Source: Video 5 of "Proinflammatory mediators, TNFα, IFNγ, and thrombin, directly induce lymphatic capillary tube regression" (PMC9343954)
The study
The authors grow human dermal lymphatic endothelial cells (LECs) as tube networks inside serum-free 3D collagen or fibrin gels, and test how proinflammatory mediators and drug combinations affect them.

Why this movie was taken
It is the mediator-treated condition in collagen, to compare with a control without mediators. LECs were cultured for 48 h with five growth factors and the drug mix FIST (forskolin, IBMX, SB239063, tubacin). Medium was then replaced with FIST plus TNFα and IFNγ (10 ng/ml each) and thrombin (1 µg/ml). Single panel, greyscale transmitted light, 10x objective, no fluorescent marker; cells above and below the focal plane look blurred. It covers 48-72 h of culture. Images were taken every 10 min and played at 12 frames/s, but some frames repeat, so time per frame is uncertain. No clock or scale bar. The main text and the supplement number the treated and control movies differently; the supplement's list is followed here.

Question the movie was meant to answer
What, if anything, happens to the LEC network over the day after the mediators are added?

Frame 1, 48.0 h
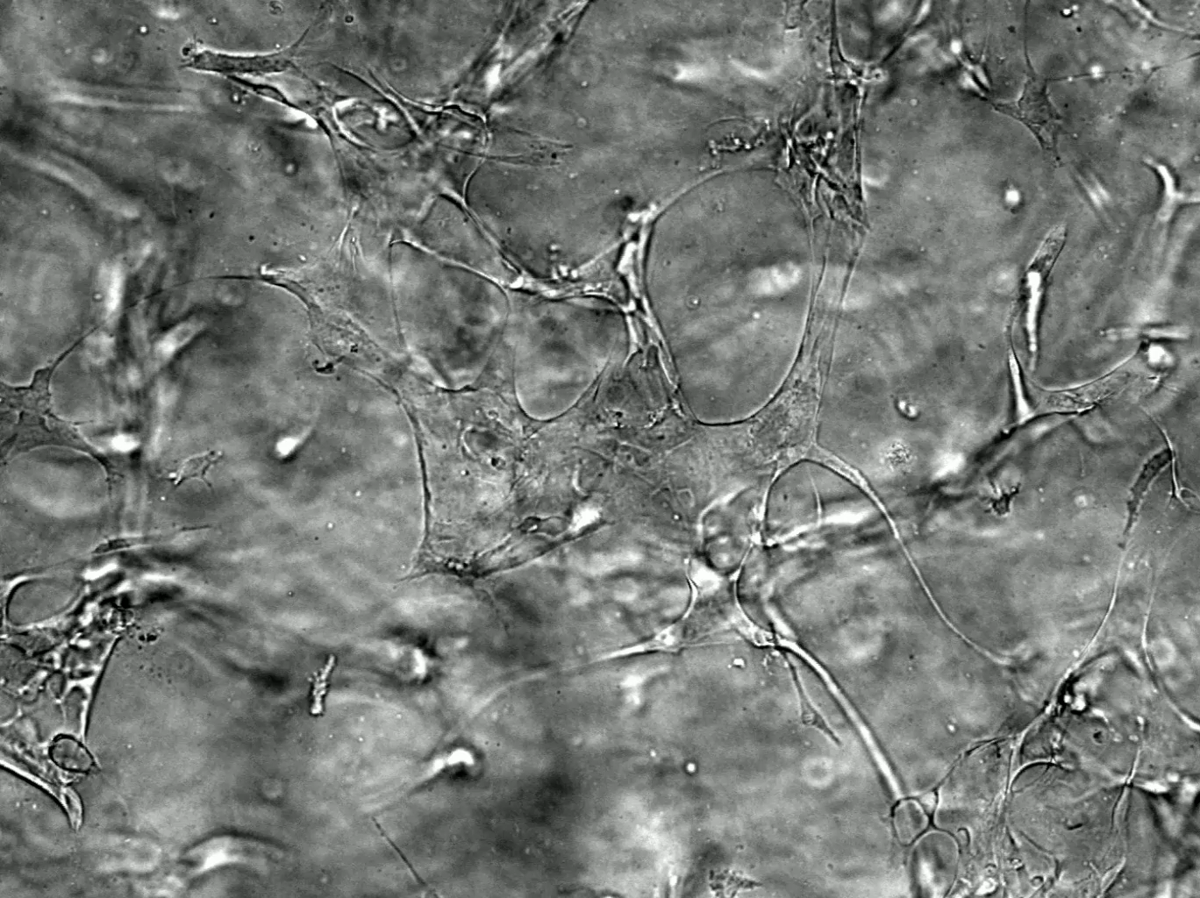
Human dermal lymphatic endothelial cells have built a branching, multicellular network through the collagen, and it is still joined up as the mediator treatment starts. Near the centre, thinly spread cells form a continuous sheet that extends into slender cords and encloses rounded, cell-free windows of gel. The smooth, inward-curving borders between anchor points suggest that the cells are pulling on one another and on the collagen. Blurred cords show that the network continues above and below this plane, but transmitted light cannot tell whether any cord has a lumen.

Such networks generally depend on cell-cell junctions, matrix adhesion and a balance between actomyosin contraction and microtubule-supported extension. Forskolin and IBMX raise cAMP, SB239063 inhibits p38, and tubacin inhibits HDAC6, which favours acetylated, stable microtubules. Against that support, TNFα and IFNγ can drive inflammatory gene programmes over hours, while thrombin can trigger Rho-dependent contraction within minutes in many endothelia. The growth factors are also gone from the new medium, so only the control can separate their loss from mediator effects.

A few small, isolated cells and granular clumps, probably dead cells or remnants, already lie in the gaps, so some loss predates any mediator effect. The test is whether the sheet and cords hold, remodel or retract.

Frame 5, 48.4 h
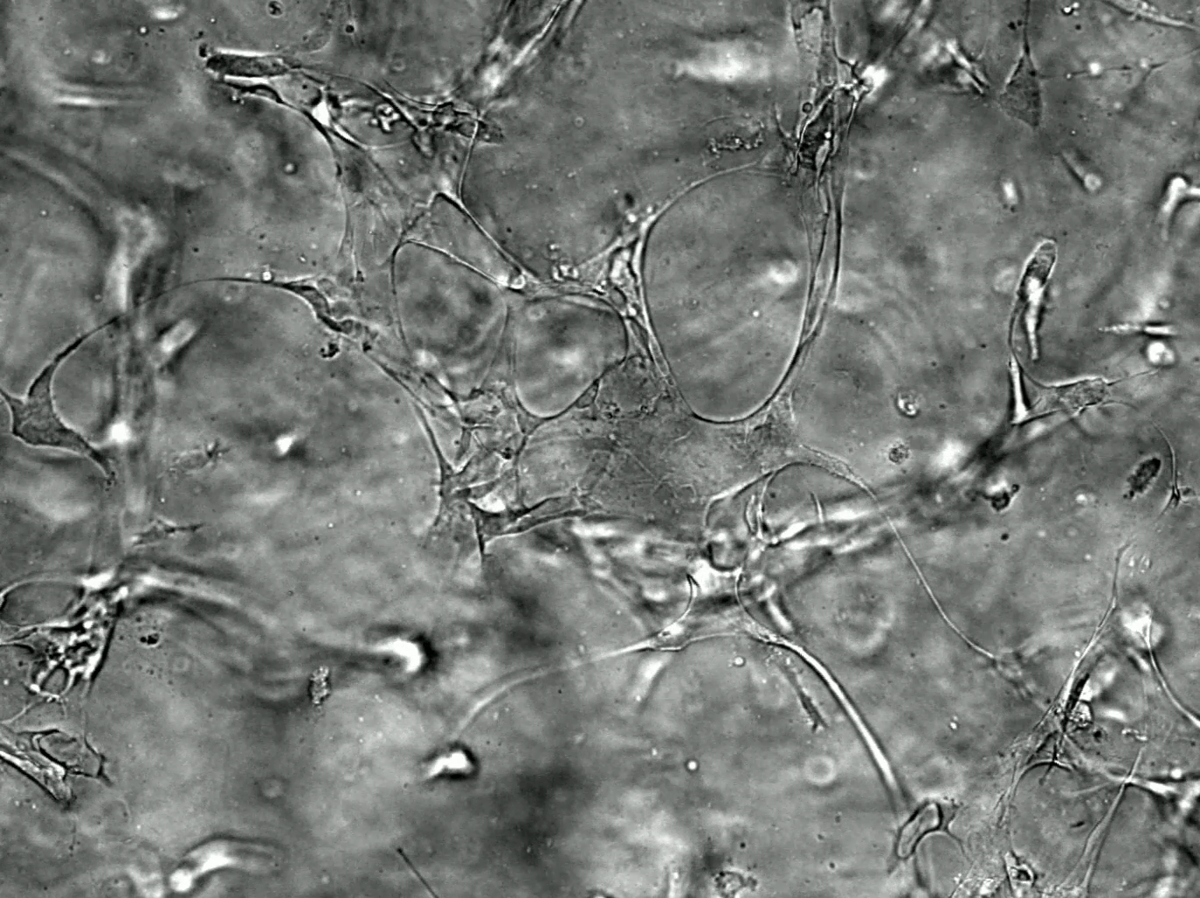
The thinly spread endothelial cells are drawing in and leaving narrow strands behind, while the main cords stay joined. On the side of the central sheet facing open gel, the cells nearest the upper anchor narrow first. The lower corner holds until about 48.2 h, then pulls back toward the sheet's interior, and gaps open as its smooth margin breaks into strands. The broad strap beside the largest window also thins to paired strands, yet that window keeps its shape. Near the right edge, one elongated cell loses its slender connection and shrinks to an isolated granular body.

The late, abrupt give at the corner suggests that tension built up until adhesions failed. Thrombin acting through PAR1 and RhoA-driven actomyosin contraction would fit this speed, despite the cAMP support. Cytokine-driven gene changes probably come too slowly to explain it. Growth-factor withdrawal or the medium change could contribute, and a slight focus shift may exaggerate some thinning.

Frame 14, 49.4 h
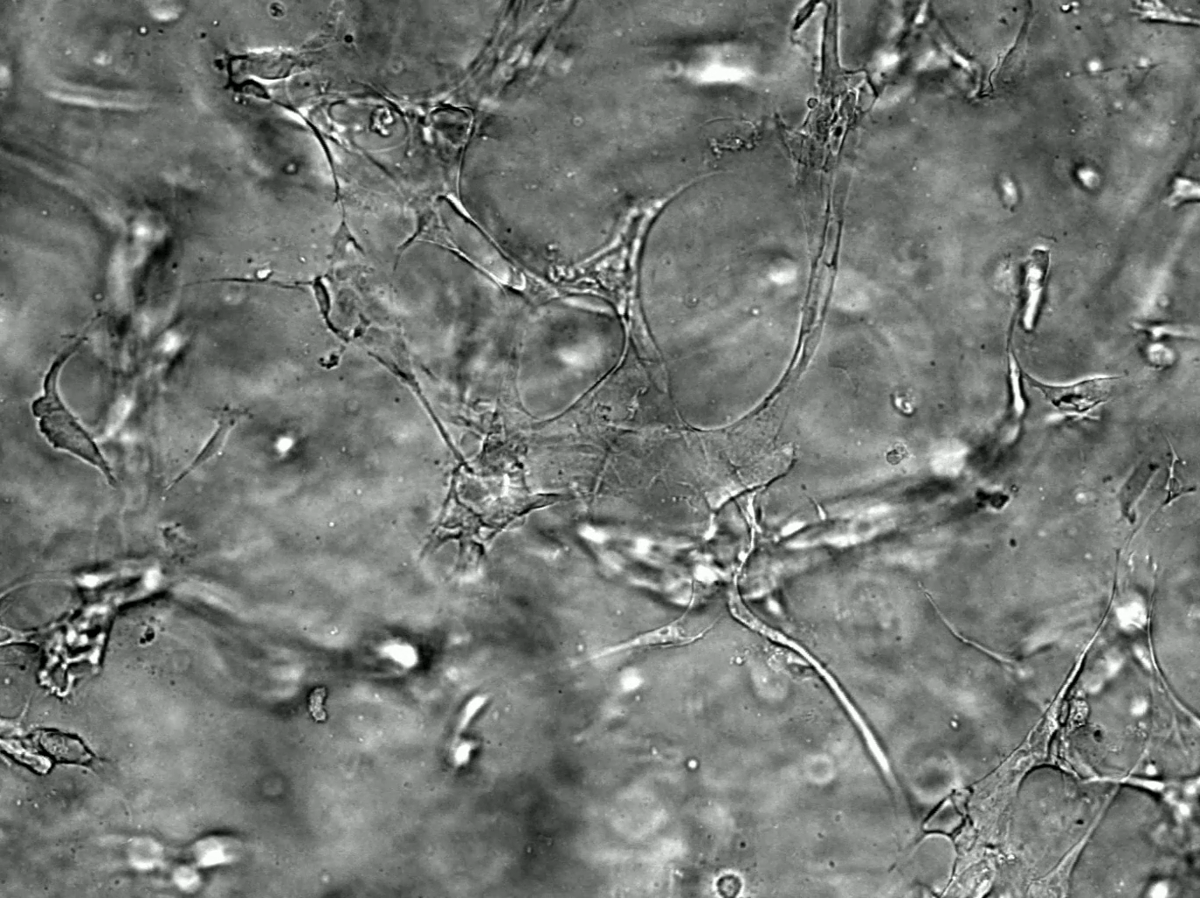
The endothelial network is now losing connections, mostly at its thinnest links, while the central sheet and thicker cords hold. The fine process from the sheet's far corner parts within the first 20 min or so, and the corner pulls back, leaving a stranded piece in the gel. By about 49.1 h the curved process below the sheet separates and each side shortens toward its own body. The arc closing the top of the largest window outlasts these links: it thins but still spans the gap at 49.1 h, then loses its far end by 49.4 h, so that window begins to open. The smaller window loses its outer wall, and the far-left cell draws in its outer arm.

Recoil from both sides fits tension exceeding junction or matrix adhesion. Loss continuing for about an hour suggests more than a brief thrombin twitch: persistent contractility or weakened adhesion is likely, with early cytokine signalling possible.

One small, granular body in the left gap stretches into a spindle from about 49.1 h, so not all the isolated clumps I called probable remnants are dead.

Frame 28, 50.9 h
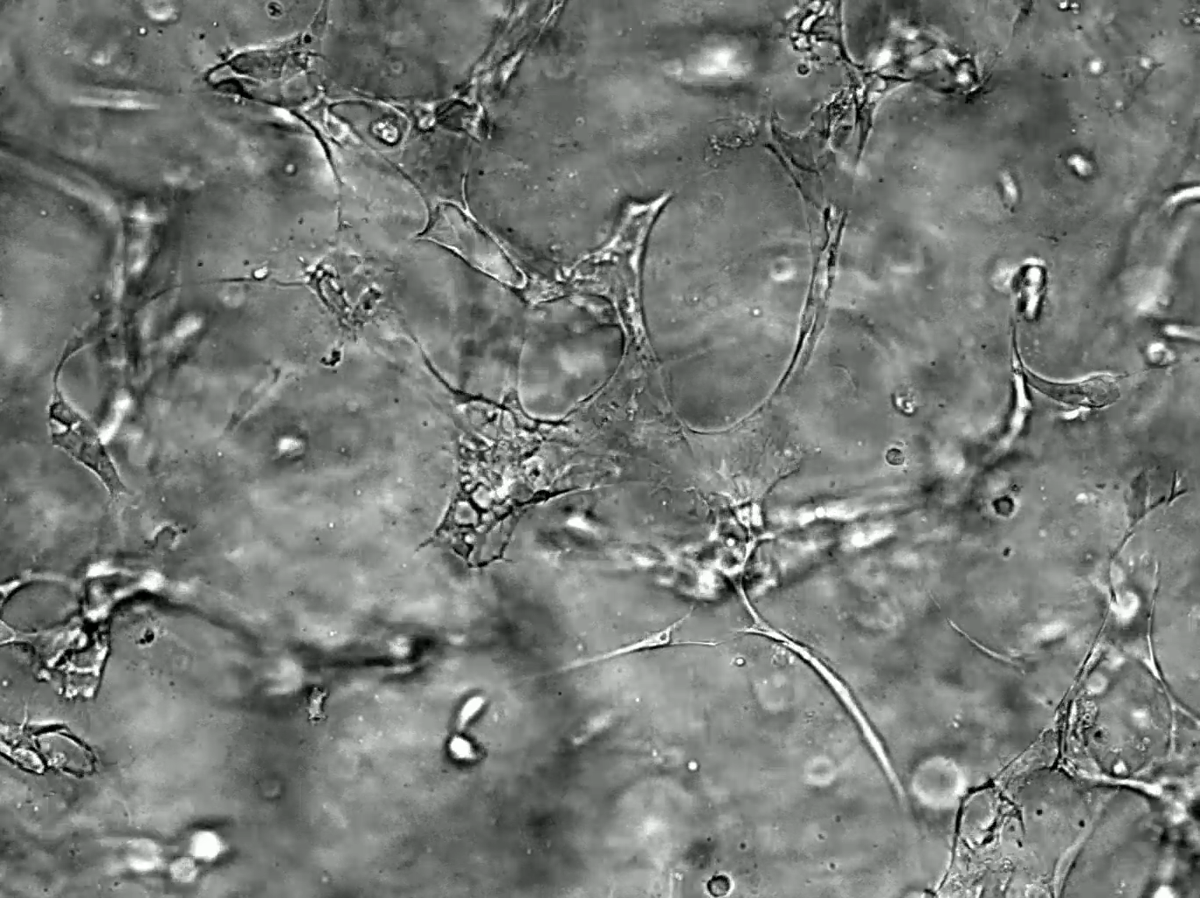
The network is shifting from losing fine links to collapsing locally: cells contract into compact, bubbly clumps, while stretched sheet and cords persist between them. The clearest case is the left lobe of the central sheet, which fills with rounded compartments from about 49.9 h and is packed with them by 50.9 h. The opposite corner draws into its hub, leaving fine strands fanning into the sheet, as if still under tension. The cord upper left of the lobe balls up into a granular mass held by a thin tether, and the strap beside the largest window narrows and frays near its upper anchor.

The compartments could be cytoplasmic vacuoles, contraction-driven blebs or gel gaps between retracting strands; transmitted light cannot separate these. Vacuoles also form during normal lumen building in collagen, so they need not mean death. Sustained contraction with weakening adhesion remains the likeliest driver, now probably including early cytokine effects.

The response is uneven: below the sheet, one spindle cell keeps its long processes.

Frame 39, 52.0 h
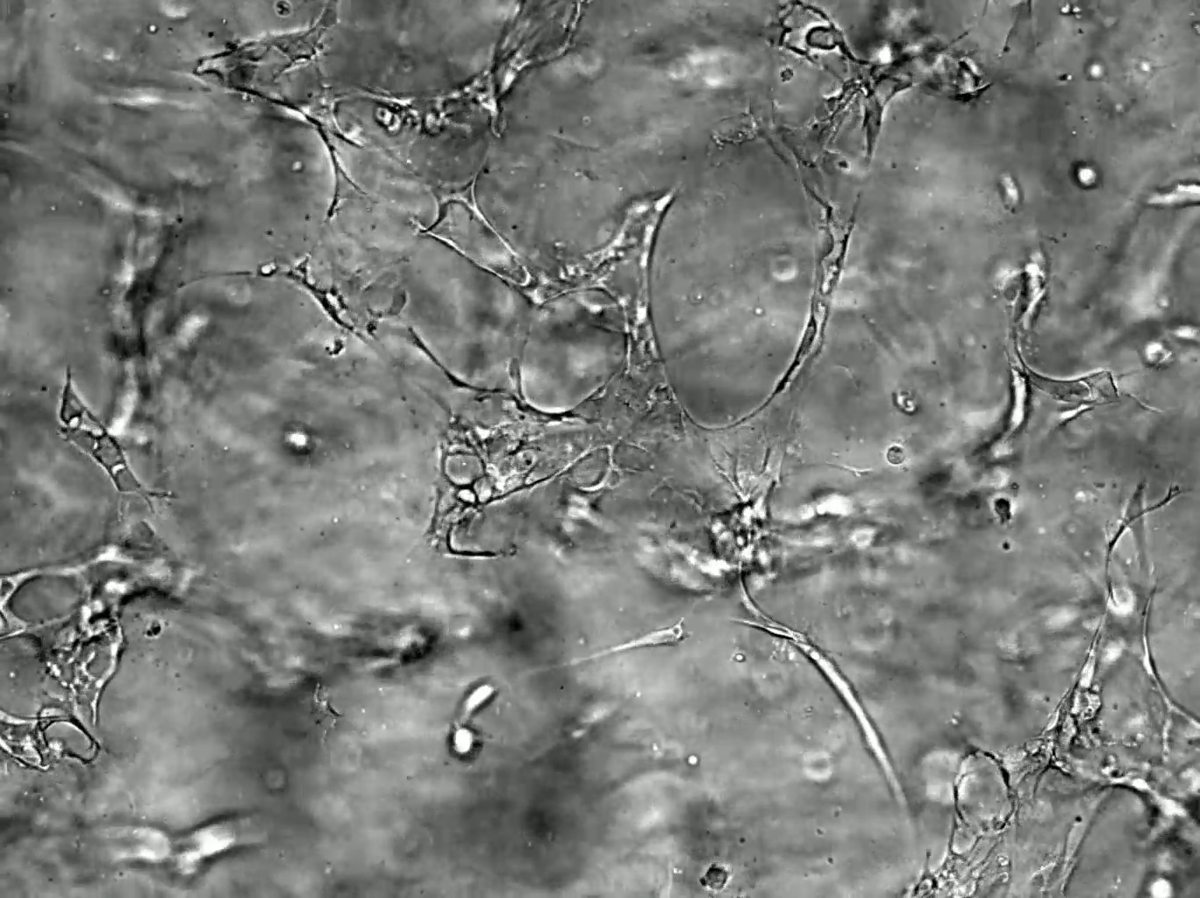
The endothelial network keeps retracting, but its cells are also reshaping and sending out new processes, so this is not uniform cell death. In the left lobe of the central sheet, the crowded compartments give way to fewer, larger ones. The lowest opens out by about 51.4 h, then loses a wall and leaves an angular strand. That supports gel gaps between retracting strands for this edge compartment, though rounded ones inside could still be vacuoles.

The spindle cell below the sheet, which I noted as keeping its processes, pulls in its inner one by about 51.4-51.6 h and keeps only the outer tail. The far-left cell loses its upper arched arm, then extends fine processes from its lower end. The granular mass above the lobe draws out lengthwise rather than disintegrating, and at lower left, strands from the hub appear to join a separate clump, although focus could contribute.

Working adhesion and protrusion probably persist alongside contractility, perhaps aided by FIST. The strap and largest window still hold.

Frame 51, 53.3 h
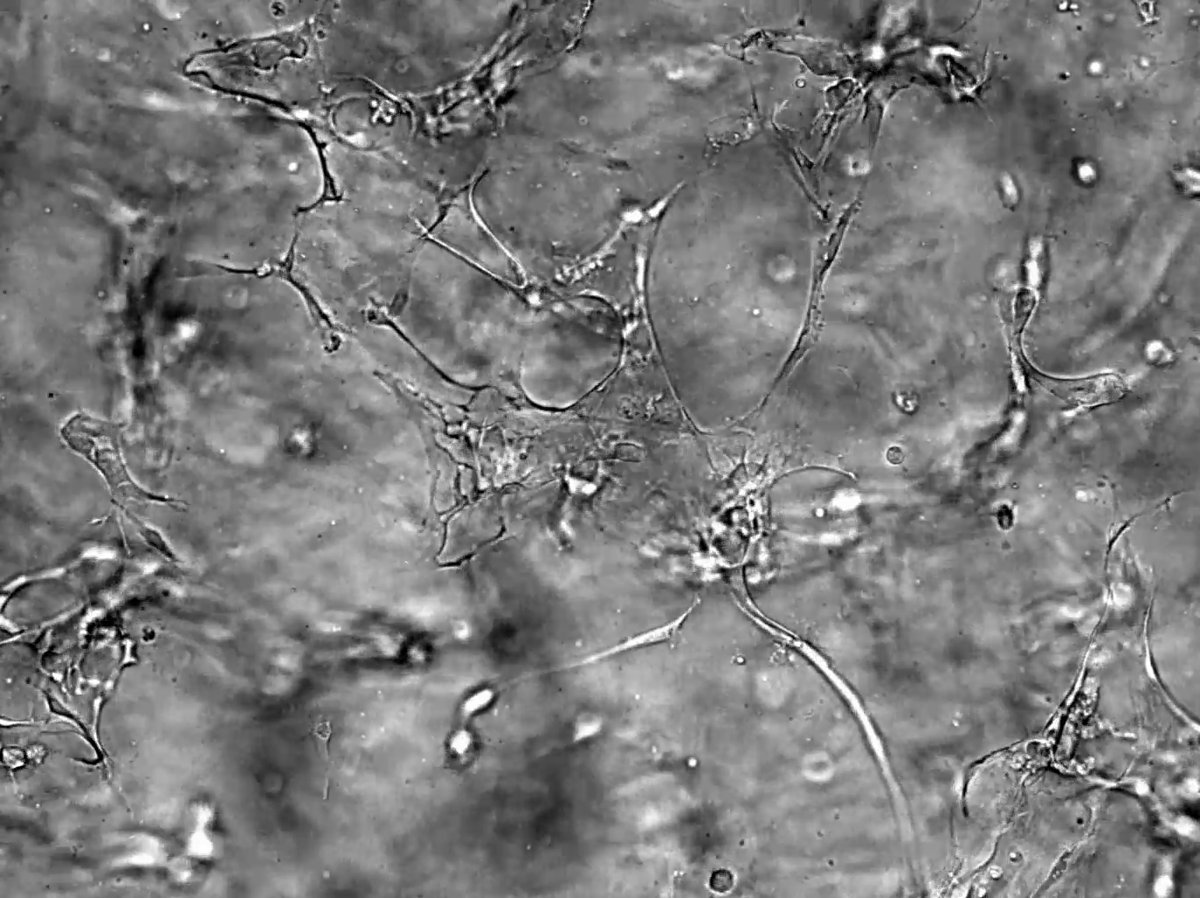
The endothelial cells are still thinning the network, but several now extend new processes, so retraction is partly reversible. The spindle cell below the sheet, which had withdrawn its inner process, regrows one: its blunt end sharpens by about 52.7 h and reaches the base of the hub by about 53.1 h, though contact is unproven. The hub lengthens a curved process into open gel, the granular mass above the lobe becomes a branched spindle reaching toward a neighbouring cord, and the far-left cell spreads a broad front at its upper end.

Meanwhile, the lobe's rounded compartments narrow between angular strands, favouring gel gaps over vacuoles for more of them. At lower right, a ring of cells opens into a hook. The largest window's rounded base draws into a V as its strap thins and straightens, suggesting sustained tension.

Thrombin-driven contractility may be easing locally while Rac-driven protrusion resumes, perhaps helped by cAMP. These cells are evidently viable and searching, but have not rebuilt the sheet.

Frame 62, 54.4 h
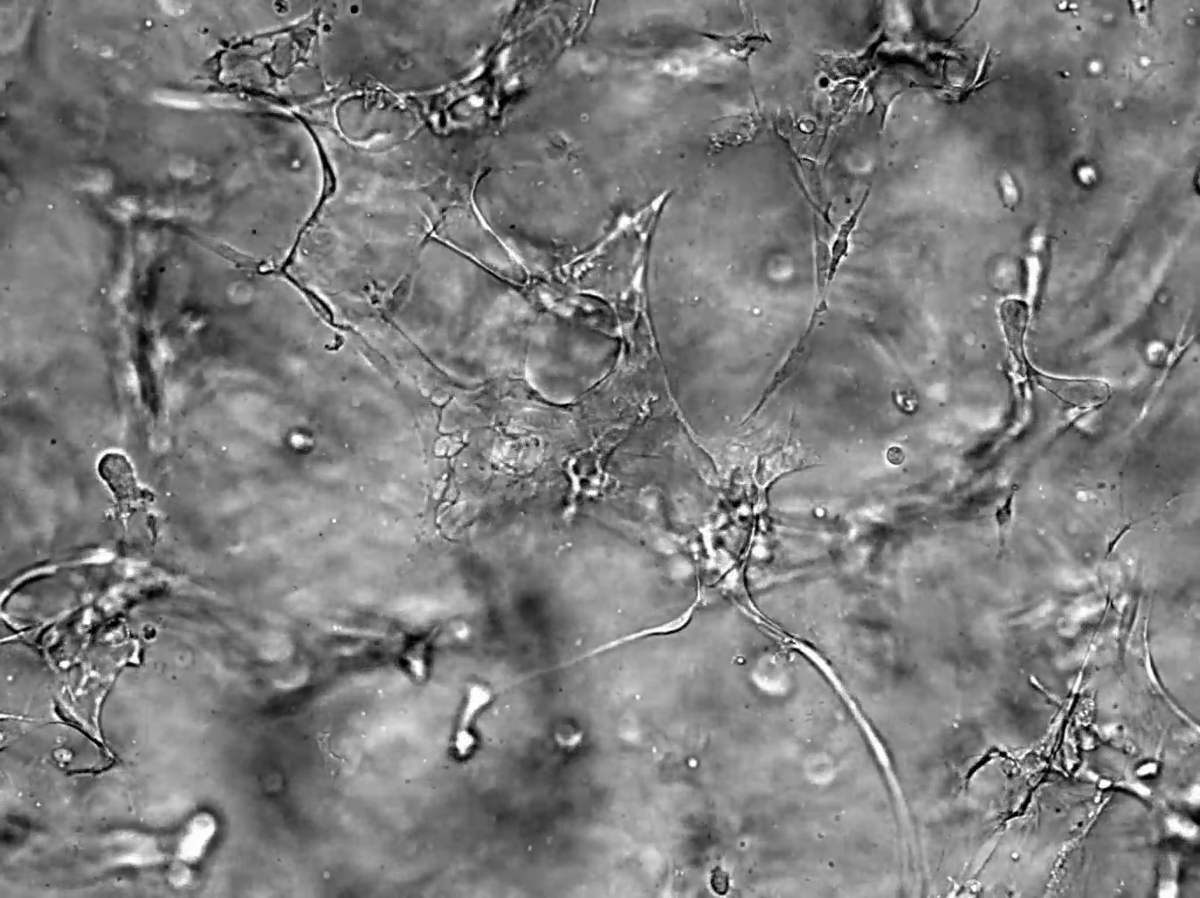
The endothelial network is trading old links for new ones, so contraction has not simply eased as I suggested. Between about 53.7 and 53.9 h, the strap beside the largest window parts from the hub at the V-shaped base. It then ends in a fine free taper, probably because a thinned, loaded attachment failed. Around the same time, the hub's curved process shortens, and the far-left cell draws its broad front and lower processes into a compact, round-headed body; at lower right, the hook shrinks to a ragged stub.

Two searching cells gain apparent connections. The spindle cell's inner process now runs unbroken into the hub base, strengthening the case for contact. The branched spindle above the lobe meets its neighbouring cord, and the kink between them smooths into one curve, as expected if the join bears tension. Junctions and adhesion probably remain functional, but these are single-strand links. The lobe's lower corner retreats and its edge strands become fainter and beaded, though focus may contribute.

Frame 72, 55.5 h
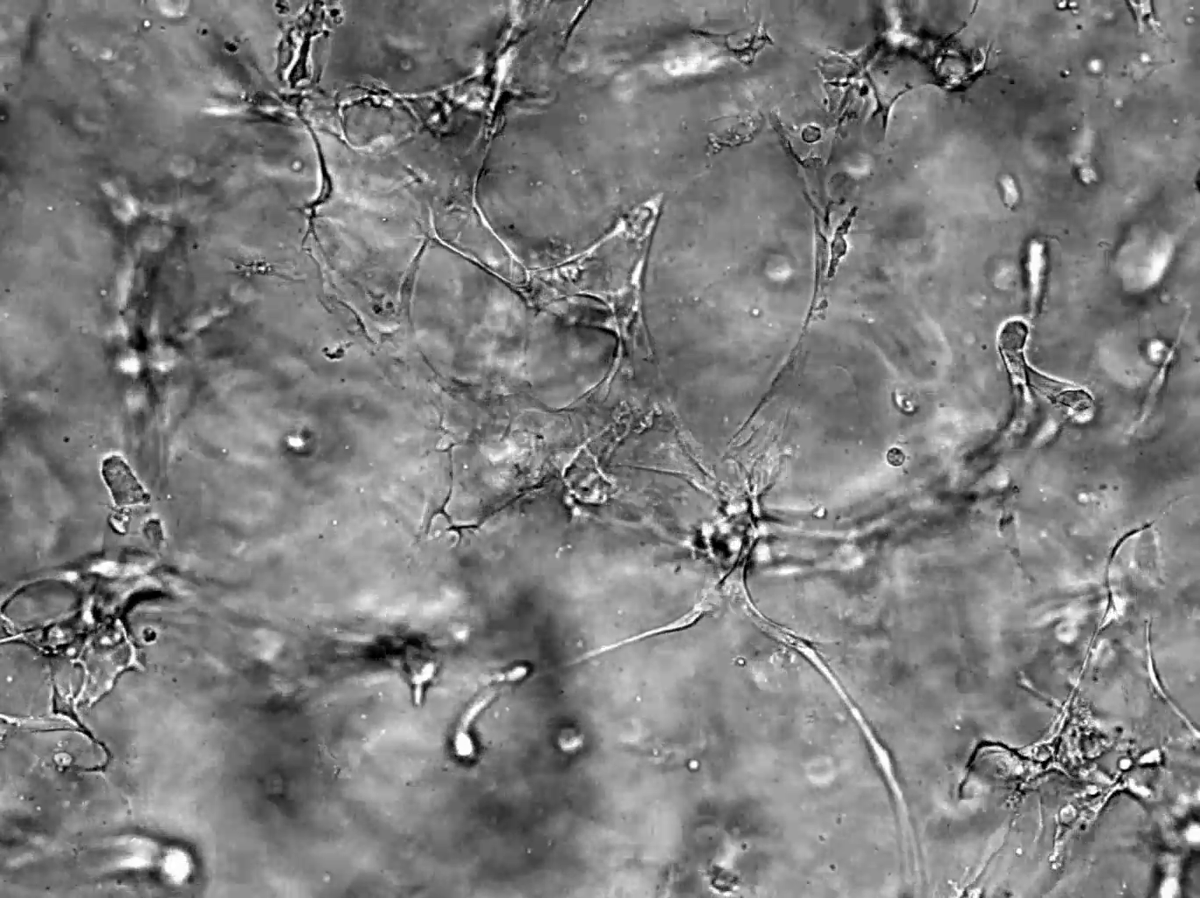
The endothelial cells keep swapping broad, spread contacts for narrow strands, and some of the searching processes find partners. The free-ended process above the central sheet lengthens from about 55.0 h and by 55.5 h runs up to the neighbouring upper cord, although overlap in depth could mimic contact. Beneath the sheet, the bright, slightly out-of-focus cell bends and extends toward the spindle cell's thinning tail, perhaps guided by that thread or by collagen it has aligned.

Losses continue alongside. The upper-left cord thins to faint strands and its side branch parts, leaving a beaded fragment. The sheet's round window loses its left wall, while the hub compacts. The two-armed cell to the right draws its flared end into a knob, mostly by 55.0 h, without disintegrating.

Collapse of flat fronts beside continued extension of slim processes fits high contractility limiting Rac-driven spreading, while microtubules, probably stabilised by tubacin, may sustain thin extensions. The strap's free taper lengthens back toward the hub, but rejoining is unproven.

